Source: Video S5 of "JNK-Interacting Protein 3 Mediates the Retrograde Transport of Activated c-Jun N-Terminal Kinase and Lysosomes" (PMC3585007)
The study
The authors image fluorescently tagged cargos moving in axons of the posterior lateral line (pLL) nerve, long sensory axons just under the skin, in intact living zebrafish, and ask what the scaffold protein Jip3 does in this transport.

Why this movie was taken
It is the mutant member of a pair with a wildtype movie (Video S4). The fish is a 3 days post-fertilization jip3nl7 mutant, which carries a premature stop codon in jip3 and is likely a null. Lamp1-mTangerine, a lysosome marker shown here in white on black, is expressed mosaically from a neuronal (neurod) promoter, in 2 axons of the pLL nerve. Single panel. Left to right is anterograde (towards the axon terminals); right to left is retrograde (towards the cell body). Fish were anaesthetised, mounted in agarose and filmed in one confocal plane with a 60x water objective, stated at 3-5 frames per second. The printed clock runs from 0.00 to 95.68 s in the frames seen. Scale bar 10 µm.

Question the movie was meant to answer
How do Lamp1-labelled particles move along pLL axons in this mutant, in each direction?

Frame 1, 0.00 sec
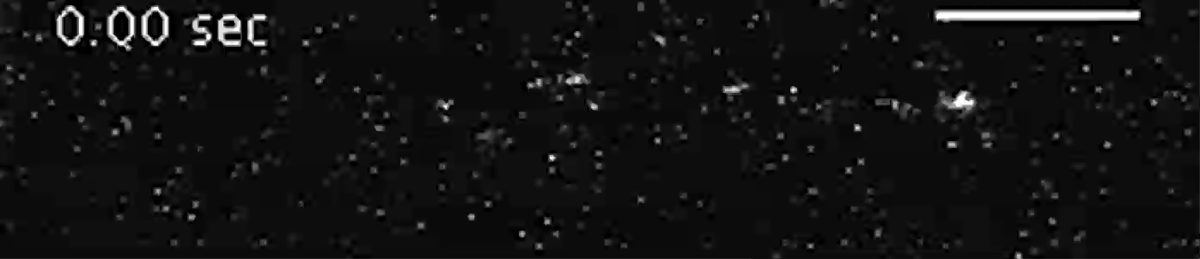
Two sensory axons of the pLL nerve are carrying Lamp1-tagged organelles, probably lysosomes and late endosomes, through a stretch of about 60 µm. Axonal microtubules point their plus ends toward the terminals, so kinesins normally haul cargo outward and dynein hauls it back to the cell body. In neurons generally, degradative organelles mature as they return, which makes retrograde traffic a clearance route for material from distant terminals. Jip3 is a scaffold known from other work to bind kinesin-1, JNK and dynein-associated components, so its loss could weaken motor attachment, motor activation or both. Comparing directions in this probable null tests whether lysosomes need Jip3 to leave, to return, or for both.

At the start, the axons hold a few discrete Lamp1 organelles strung along the nerve's long axis, with the brightest cluster toward the terminal end; the single-pixel specks scattered everywhere are mostly detector noise. That cluster may be one large lysosome or several close together. The enlarged particle, just over 1 µm long, stretches along the axon, which fits a tubular organelle, two neighbours, or movement during the exposure. One frame cannot reveal direction, or separate stalled cargo from moving cargo, so no transport defect can be read yet.

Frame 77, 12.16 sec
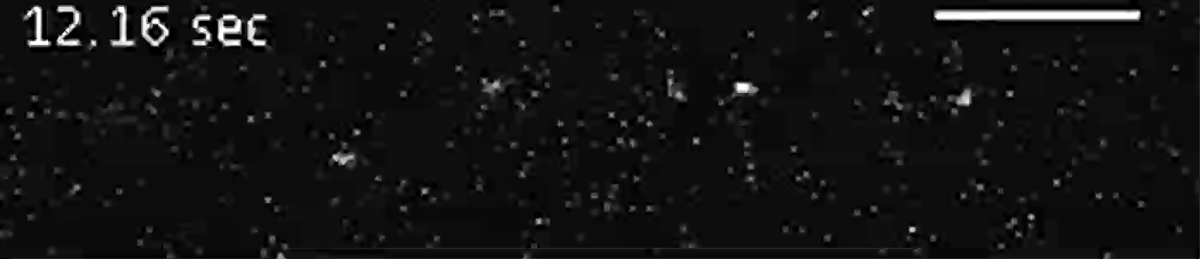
Lysosome-type cargo is hauled both ways in these probable null axons, and most of what moves is heading back to the cell body, so losing Jip3 has not abolished dynein-type work. In the main row, one Lamp1 organelle runs about 12 µm retrograde, at roughly 1.5 µm/s between pauses, and a fainter one returns about 17 µm at a similar pace. Two more, starting close together, step back 5-6 µm. In the offset row, probably the second axon, another covers about 7 µm at roughly 0.6 µm/s.

Against this stream, the brightest mobile organelle hardly moves for 3 s, then travels about 8 µm anterograde, slowing near the middle and finishing at over 1 µm/s. It crosses returning cargo in its own row without either stopping for good. Such uneven progress fits kinesin engagement alternating with pauses or opposing dynein pull, though motors are not visible here.

The cluster toward the terminals vanishes for about 1 s near the start, along with a spot beside it, then returns dimmer at the same site. A lapse of focus is likelier than departure and return. Twelve seconds cannot show whether returns are rarer than in wildtype.

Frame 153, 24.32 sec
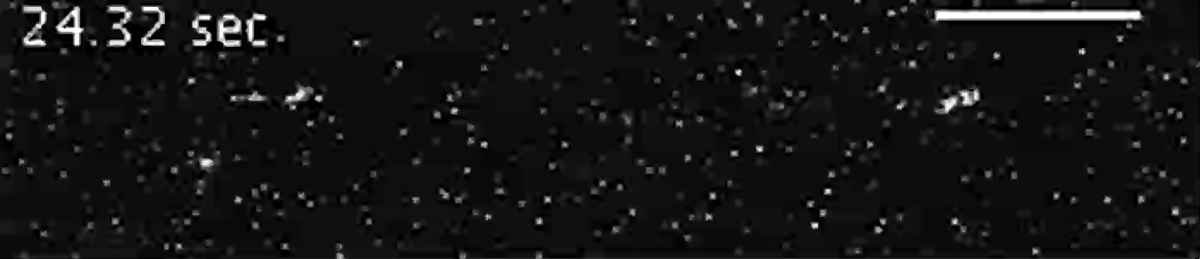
Individual lysosome-type organelles in these axons keep changing speed, so motor output varies even without Jip3. The bright anterograde organelle leaves at nearly 2 µm/s, slows to about 0.7 µm/s, then halts beside the stationary cluster near the terminal end, whose signal rises by about half. It may have tethered, begun fusing or jammed behind a local obstacle, but close overlap looks the same at this resolution. A dimmer organelle in the same row turns outward near 14 s and covers about 13 µm at 1.3 µm/s, and another starts outward behind it.

Retrograde hauling also continues. The offset organelle covers nearly 7 µm at about 0.6 µm/s, with little pausing. In the main row, one organelle runs cell-body-ward at about 1.3 µm/s, slows, and meets a fainter one advancing anterogradely; they emerge on unbroken courses, so they passed. Another steps back about 6 µm by 17 s, crosses outward cargo, then holds for about 5 s. Dynein-type transport is evidently working here, but whether it is less frequent than in wildtype remains open.

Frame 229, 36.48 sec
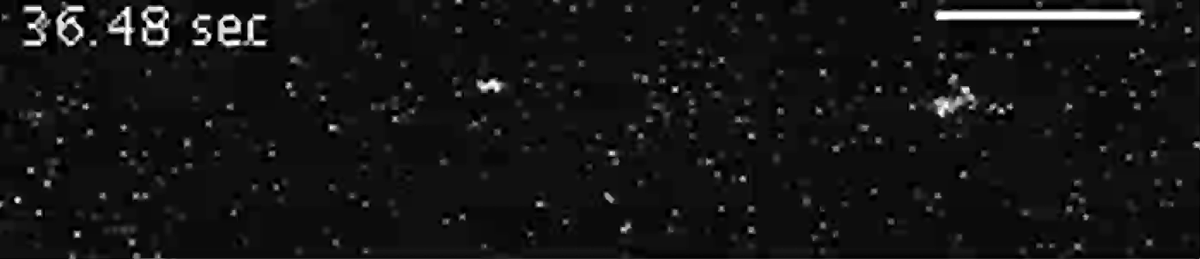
Kinesin-type hauling continues without Jip3, and the crossing organelles have resolved into separate anterograde and retrograde runs. The anterograde one starts at about 0.6 µm/s, holds near 1.1 µm/s mid-run, then nearly stops, covering about 9.5 µm. Its former partner pauses for 2 s, then continues about 8 µm cell-body-ward at over 1 µm/s. The two therefore passed, and neither reversed. Such gradual speed changes probably reflect shifting motor engagement or opposing pull.

Retrograde cargo remains common. The offset organelle keeps moving about 7-8 µm toward the cell body, at up to 0.9 µm/s, while fading. A third returning particle moves about 6 µm at 0.5 µm/s and slips past the anterograde organelle near 32 s. Since both share one row, opposing cargo can probably pass within a single axon.

The cluster near the terminals remains parked while the dimmer outward organelle, after pausing for about 3 s, reaches it near 36 s. This could be repeated docking at one site, but loose tethering, fusion and simple overlap remain indistinguishable. Another faint organelle moves outward about 9 µm, then pauses.

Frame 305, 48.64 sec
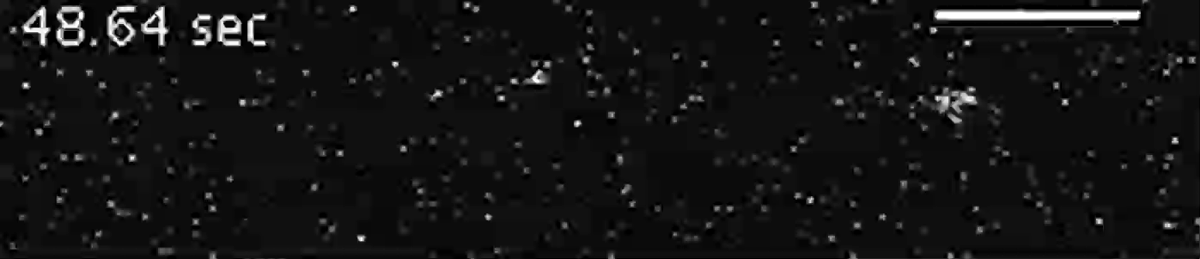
Kinesin-type transport is moving at least four lysosome-type organelles outward at very different speeds. The bright one that was slowing creeps anterograde by only about 2.5 µm over the whole interval, near 0.2 µm/s. The parked cluster holds its position, so tissue drift does not explain the creep. The organelle may have few engaged motors, an opposing dynein pull, or drag from crowding.

Behind it, a dimmer organelle can be followed from about 39 s over 16 µm at 1.4-1.8 µm/s, ending roughly 5 µm short of the slow one. Ahead of it, two faint organelles run outward toward the cluster at about 1.5-1.7 µm/s. Fast kinesin-type runs are thus available in the same row without Jip3, so the creep is probably local to its cargo or track.

Dynein-type transport also persists. The returning particle that had passed the creeper pauses for about 4 s, then moves roughly 6 µm cell-body-ward at about 1 µm/s, crossing the fast outward organelle near 45 s. It is dim, and too little traffic to judge a dynein defect.

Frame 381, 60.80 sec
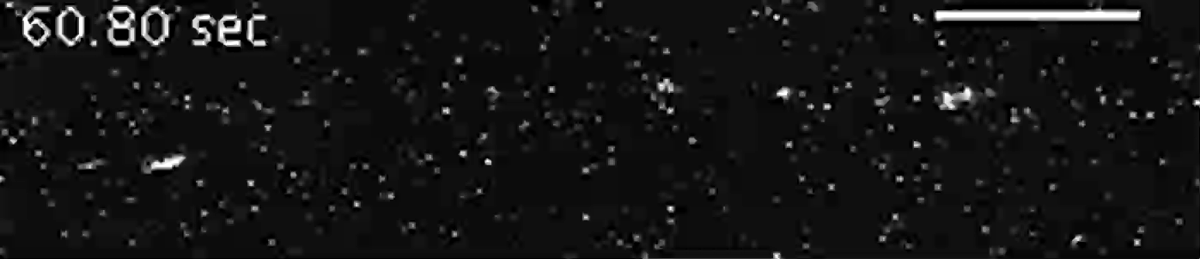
Kinesin-type hauling dominates what can be seen here, with lysosome-type organelles moving outward at different speeds in the same nerve. The fast follower catches the creeping organelle about 3.5 s in, travels with it for some 4 s, then overtakes it and continues outward, averaging about 1.4 µm/s over 17 µm. The slower one recovers to roughly 0.5 µm/s. The bright one stays slow and the dim one fast afterwards, so an exchange of identities is unlikely. Overtaking in one row argues against a roadblock spanning the axon and favours weaker net pull on the slow cargo.

A bright Lamp1 organelle also enters from the cell-body side in the offset row, probably the second axon, speeding up to nearly 2 µm/s, with a fainter companion trailing it by the end. Its 2 µm length may reflect a tubular organelle or motion during the exposure.

Dynein-type returns continue but are fainter. One organelle comes in from the terminal side at 1-1.6 µm/s and slows toward the parked cluster. Another appears to leave the cluster's cell-body side and moves back about 3 µm, and the earlier returning particle steps back roughly 6 µm more.

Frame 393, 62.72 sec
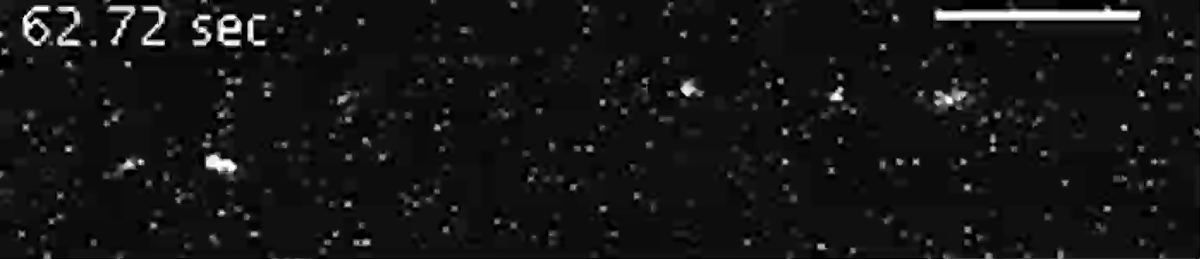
Kinesin-type transport is moving at least five Lamp1 organelles outward at once, each at its own pace. In the offset row, the bright organelle runs anterograde almost steadily at about 1.4 µm/s, while its fainter companion averages nearer 1 µm/s and falls behind. In the other row, the leading organelle keeps about 1.3 µm/s and the former creeper about 0.6 µm/s, widening their separation, while a dim organelle well behind advances at about 1 µm/s. Cargo therefore moves independently, probably because each organelle has its own number or activity of engaged motors. Fast outward runs in both rows show that losing Jip3 leaves this transport available.

The bright organelle stays about 2 µm long for most of the run, then looks more compact. At this speed and frame rate, movement during exposure would add only a few tenths of a micrometre, so my earlier motion explanation is weak. A flexible tubular organelle or several travelling together fits better.

The terminal-side cluster remains parked. Dynein-type movement is faint but present: the organelle beyond the cluster edges about 0.6 µm closer to it, and another moves back about 2 µm from its other side, meeting the leading outward organelle.

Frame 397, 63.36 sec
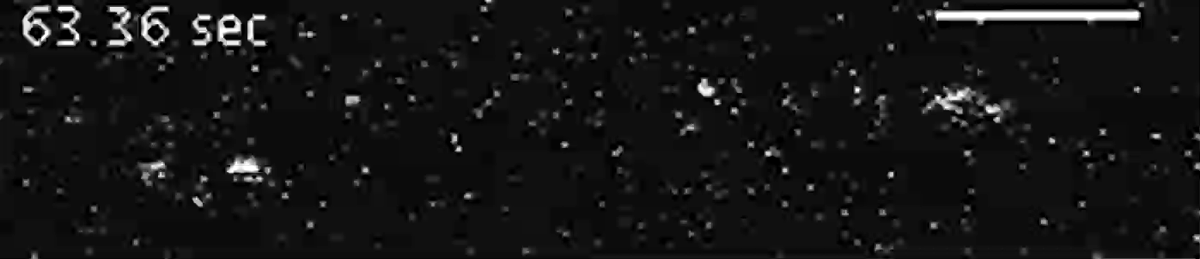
Kinesin-type motors speed up on several Lamp1 organelles within less than a second, so each cargo's pace is adjustable even without Jip3. The former creeper goes from about 0.6 to roughly 1.3 µm/s, covering 0.8 µm. Its earlier slowness was therefore not a fixed property of that organelle, and a temporary shortage of engaged motors, opposing pull or local drag now fits better than permanently weak motor attachment. In the offset row, the bright organelle and its companion both run at nearly 2 µm/s, so their 4.5 µm gap has stopped widening. The leading organelle in the other row also quickens, to about 1.7 µm/s.

The bright organelle remains 1.5-2 µm long, so its brief compactness was probably flicker. The parked cluster broadens between frames without leaving; the incoming organelle on its terminal side has closed to about 2 µm, which contributes to that breadth. A second, fainter returning organelle has just passed the leading outward one and moves cell-body-ward at nearly 2 µm/s. Dynein-type pull can thus act within micrometres of kinesin-type pull, though this dim pass lasts only moments.

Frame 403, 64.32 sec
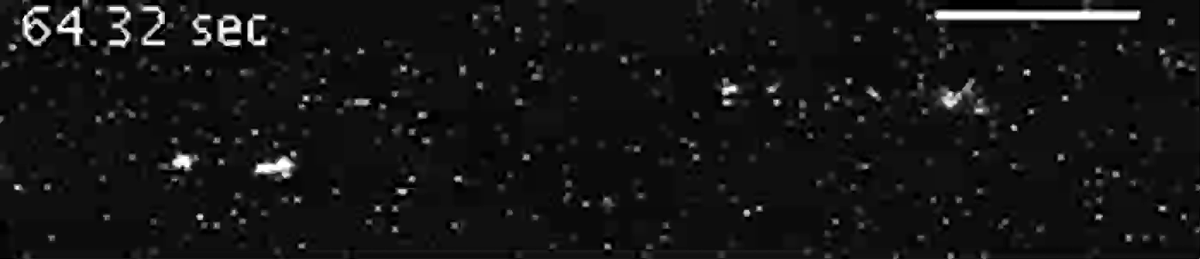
Kinesin-type transport keeps three bright Lamp1 organelles moving outward at similar speeds. In the offset row, the bright organelle averages about 1.6 µm/s and its companion about 1.4 µm/s, their gap still near 4.5 µm. The former creeper in the other row holds about 1.2 µm/s, so its recovery has now lasted more than a second and was not a brief jerk. That further supports a temporary restraint on this cargo. The leading organelle ahead of it instead halts about 4 µm short of the cluster, so running and paused cargo share one row.

The bright organelle changes outline as it travels, briefly showing two lobes before looking like a slanted, roughly 2 µm body again. This fits a flexible tubule or two tethered organelles, though detector noise could split a dim middle. Its companion becomes more compact and brighter over several frames, probably by coming into focus.

Dynein-type transport brings the organelle from beyond the cluster onto its terminal side, where the two overlap. The fainter returning organelle covers about 2 µm, then stops just ahead of the former creeper.

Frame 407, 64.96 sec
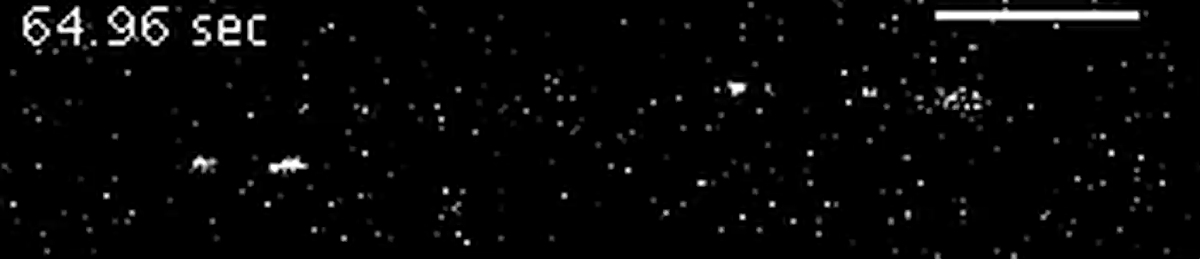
Kinesin-type motors are still driving three bright Lamp1 organelles outward, but the paces have shifted, so no cargo holds a fixed rank. In the offset row, the bright organelle eases to about 1 µm/s while its companion holds near 1.5 µm/s, narrowing their gap from about 4.5 to 4.1 µm. One cargo slowing while its neighbour keeps going points to control at the level of the individual organelle, probably fewer engaged motors or a brief opposing pull. The closing distance is only slightly larger than the flicker of these dim outlines, so it needs longer to confirm.

The former creeper also slows to about 0.7 µm/s, so its recovery may be intermittent. The faint particle about 4 µm on the cell-body side of the parked cluster stays put; it is the earlier leading organelle, still paused after its run. The returning organelle just ahead of the creeper also stays put, so no net retrograde movement is measurable in this 0.64 s. The cluster remains in place.

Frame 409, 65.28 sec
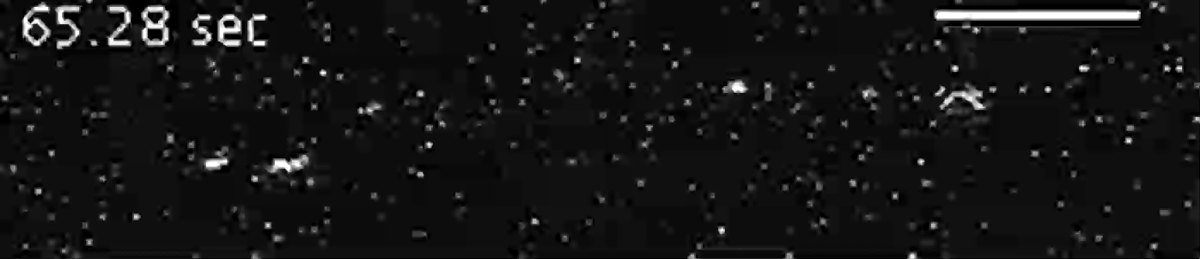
Kinesin-type transport appears to pause on two of the three Lamp1 organelles while the third keeps running, so motor output is again set cargo by cargo. In the offset row, the bright organelle makes no measurable progress over 0.32 s. Its fainter companion advances about 0.5 µm, mostly in the last 0.16 s, cutting their gap from about 4.2 to 3.5 µm. This supports the closing I called tentative earlier. If both are in one axon, a track-wide stop is unlikely, and fewer engaged motors, brief opposing pull or drag at the leading organelle is a better guess.

The former creeper also holds still, extending its slowing and fitting intermittent restraint. Such short halts are provisional, because the movie's compression changes here and may carry over old outlines. The same caution applies to the parked cluster's sudden arched shape, which I would not read as membrane remodelling. The faint particle beside it stays put, and no retrograde run is visible.

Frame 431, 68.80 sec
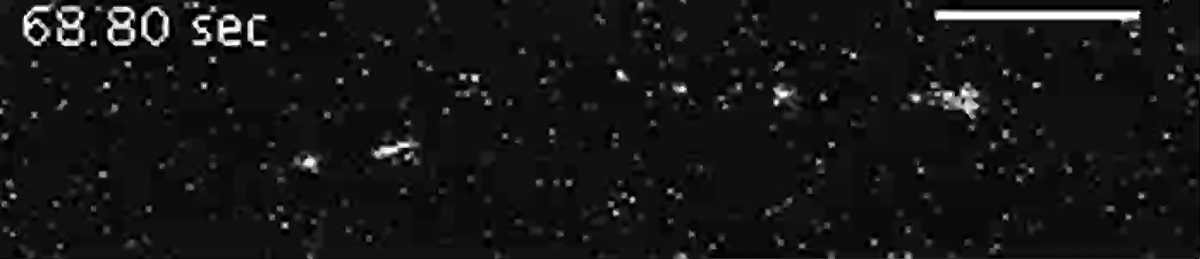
Kinesin-type transport resumes on the organelles that seemed to halt, so those stops were brief or partly an artefact of carried-over outlines. In the offset row, the bright Lamp1 organelle covers about 5 µm at an average of 1.4 µm/s. Its companion follows evenly at about 1.3 µm/s, and their gap reopens from roughly 3.6 to 4 µm. The earlier closing was therefore temporary, which fits motor engagement that fluctuates separately on each organelle.

The former creeper advances about 2.3 µm, near 0.65 µm/s, so it is moving but still restrained. Behind it, two dim organelles also travel outward, at roughly 1.3 and 0.9 µm/s. The paused particle beside the parked cluster edges closer before it is lost, and the cluster loses its arch without shifting.

Dynein-type transport resumes too. The faint returning organelle ahead of the creeper starts off again near 66.5 s, passes it, and covers about 4 µm cell-body-ward at up to 2 µm/s. Jip3 is thus not strictly needed for a fast return, although one dim run says nothing about how often these occur.

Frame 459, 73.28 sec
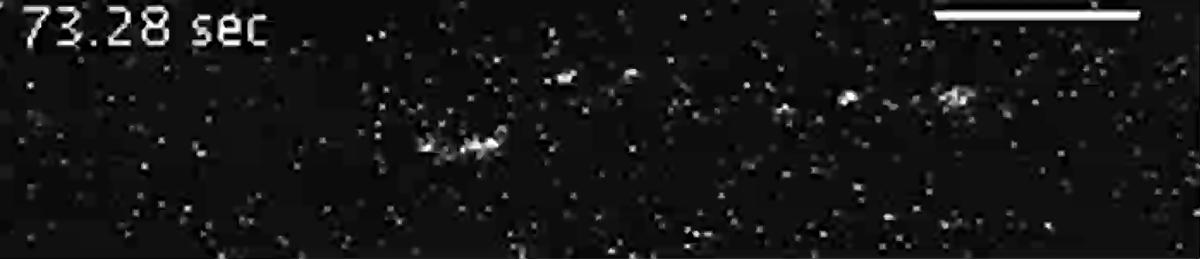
Kinesin-type transport continues outward while individual Lamp1 organelles stall and restart independently. In the offset row, the bright organelle makes almost no headway for about 1 s, then resumes at roughly 1.2 µm/s. Its companion keeps going at about 1.3 µm/s, so their gap shrinks from about 4 to 2.5 µm. This stall lasts longer than the one I suspected near 65 s, making an organelle-specific loss of net pull, through fewer engaged motors or local resistance, more credible.

In the other row, the former creeper advances about 3 µm at an uneven 0.7 µm/s, toward the still-parked cluster. Well behind it, a dim organelle moves outward at about 1.1 µm/s toward another that has barely shifted. A further faint one slips off the cluster's terminal side near 71 s and then slows.

The returning organelle continues about 4-5 µm cell-body-ward, at 1.5-2 µm/s, until it meets the dim outward one near 72 s and cannot be followed further. Dynein-type transport therefore persists, but as a single faint run against several outward ones. That bias is consistent with impaired return of lysosomes, but only counts against wildtype could establish it.

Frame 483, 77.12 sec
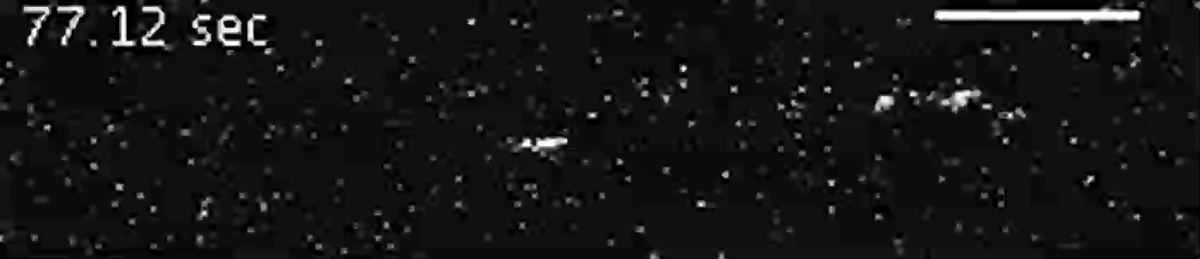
Kinesin-type transport brings two Lamp1 organelles together in the offset row, because the leader loses net outward pull while its follower keeps running. The bright organelle slows from about 0.7 µm/s to a near halt around 75 s. Its companion closes at roughly 1.7 µm/s, and their gap shrinks from about 2.7 µm to overlap.

The overlapping pair then moves outward at just over 1 µm/s, speeding to nearly 2 µm/s by the end. Shared movement suggests tethering, early fusion or similar pacing on neighbouring tracks. A trailing lobe about 1.2 µm behind the main body at the end argues against complete fusion, although it could be the tail of a tubular organelle.

In the other row, the former creeper slows to about 0.45 µm/s, ending some 3.6 µm short of the parked cluster. The dim organelle well behind it nearly stops for 2 s, then runs outward again at about 1.6 µm/s, while the one it was approaching also restarts. The faint spot just terminal to the cluster, which earlier slipped off it, now barely moves. No retrograde run is visible.

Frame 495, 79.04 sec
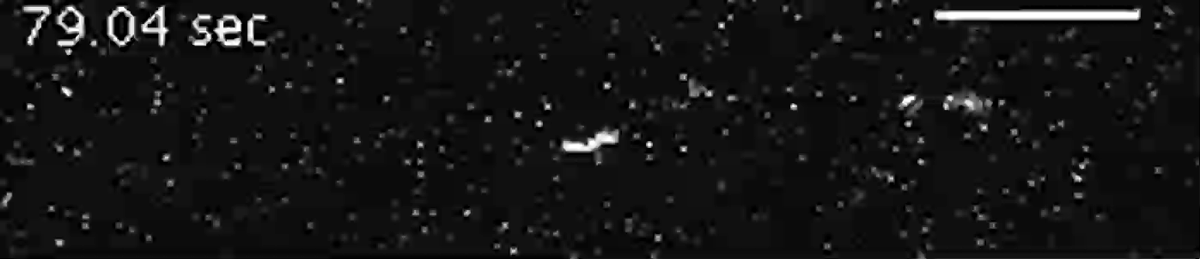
Kinesin-type transport carries the overlapping Lamp1 organelles outward as one unit, so whatever joined them has now held for another 2 s. The pair covers about 2.4 µm, easing from roughly 1.7 to 1 µm/s. Its length stays near 2.2-2.6 µm, and the separate trailing lobe is now continuous with the main body. Near-constant length with both ends in step favours tethering or fusion over chance overlap, although matched pacing is still possible. Toward the end the body kinks, its front shifting sideways by about 0.5 µm; a flexible tubule or two tethered organelles on slightly offset tracks would both do this.

In the other row, the former creeper slows to about 0.4 µm/s for 1 s, then advances at nearly 1 µm/s to within 2.7 µm of the parked, dimmer cluster. This uneven progress fits its intermittent restraint. Farther back, the dim outward organelle runs at about 1.4 µm/s and draws level with the one ahead, which has paused again near 34 µm of its path short of the cluster by about 13 µm. No retrograde run is visible.

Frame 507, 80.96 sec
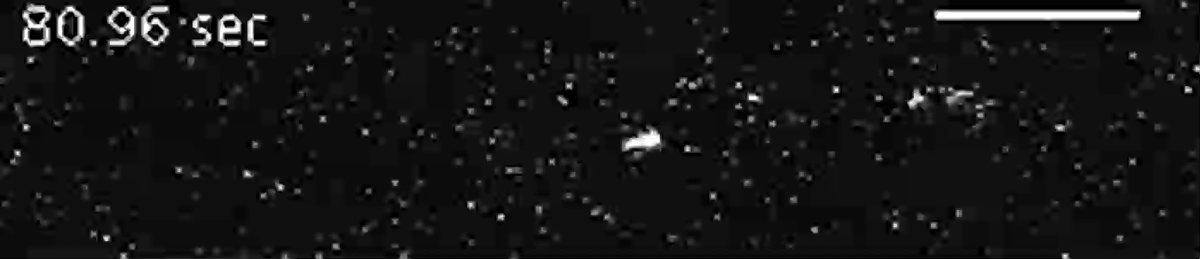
Kinesin-type transport keeps the joined Lamp1 organelles moving outward while they draw together. The front advances about 2.1 µm, near 1.1 µm/s, but the rear averages about 1.5 µm/s, so the body shortens to roughly 1.7-1.8 µm, mostly by 80.3 s. The kink flattens early, so it was transient bending rather than a lasting track switch. A rear organelle sliding alongside its partner, a tubule recoiling, or progressing fusion would all shorten the body this way; a change of tilt out of the focal plane could too. My use of constant length as evidence for tethering or fusion was therefore premature, although the two have still not separated.

In the other row, the former creeper nearly halts about 2 µm short of the parked cluster, continuing its intermittent progress. Behind it, the dim organelle keeps running outward at about 1.4 µm/s, passing the paused one in the same row, so that pause does not block the axon. Beyond the cluster, the faint spot that had barely moved sets off outward at about 1.2 µm/s. No retrograde run is visible.

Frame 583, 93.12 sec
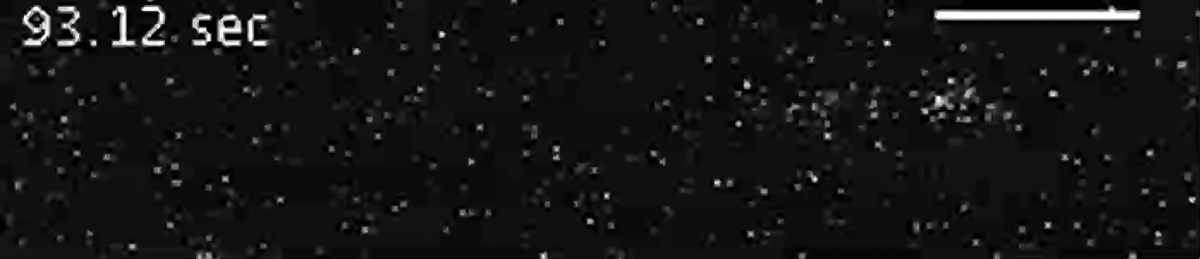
Kinesin-type transport carries the joined Lamp1 organelles about 7 µm farther outward, then loses most of its pull on them where the two axons converge. They run at about 1.3 µm/s until 85 s, then slow to roughly 0.8 µm/s while dimming, and become a diffuse patch that creeps on at only about 0.3 µm/s after 88 s. The continuous path makes the patch probably the same cargo, slowed and out of focus. Their length varies between about 1.4 and 2.4 µm, so whether they fused remains unresolved.

In the other row, the dim follower advances about 8 µm at 1.2 µm/s, reaching the parked cluster's cell-body side near 88 s. The former creeper merges with that cluster near 85 s, which fits docking or crowding but also simple overlap. The paused organelle behind restarts near 84 s, draws level with the diffuse patch by 91 s and seems to continue past it. Beyond the cluster, the faint outward spot runs on about 2-3 µm before being lost.

No clear retrograde run is visible until the last second, when part of the cluster may begin to edge toward the cell body.

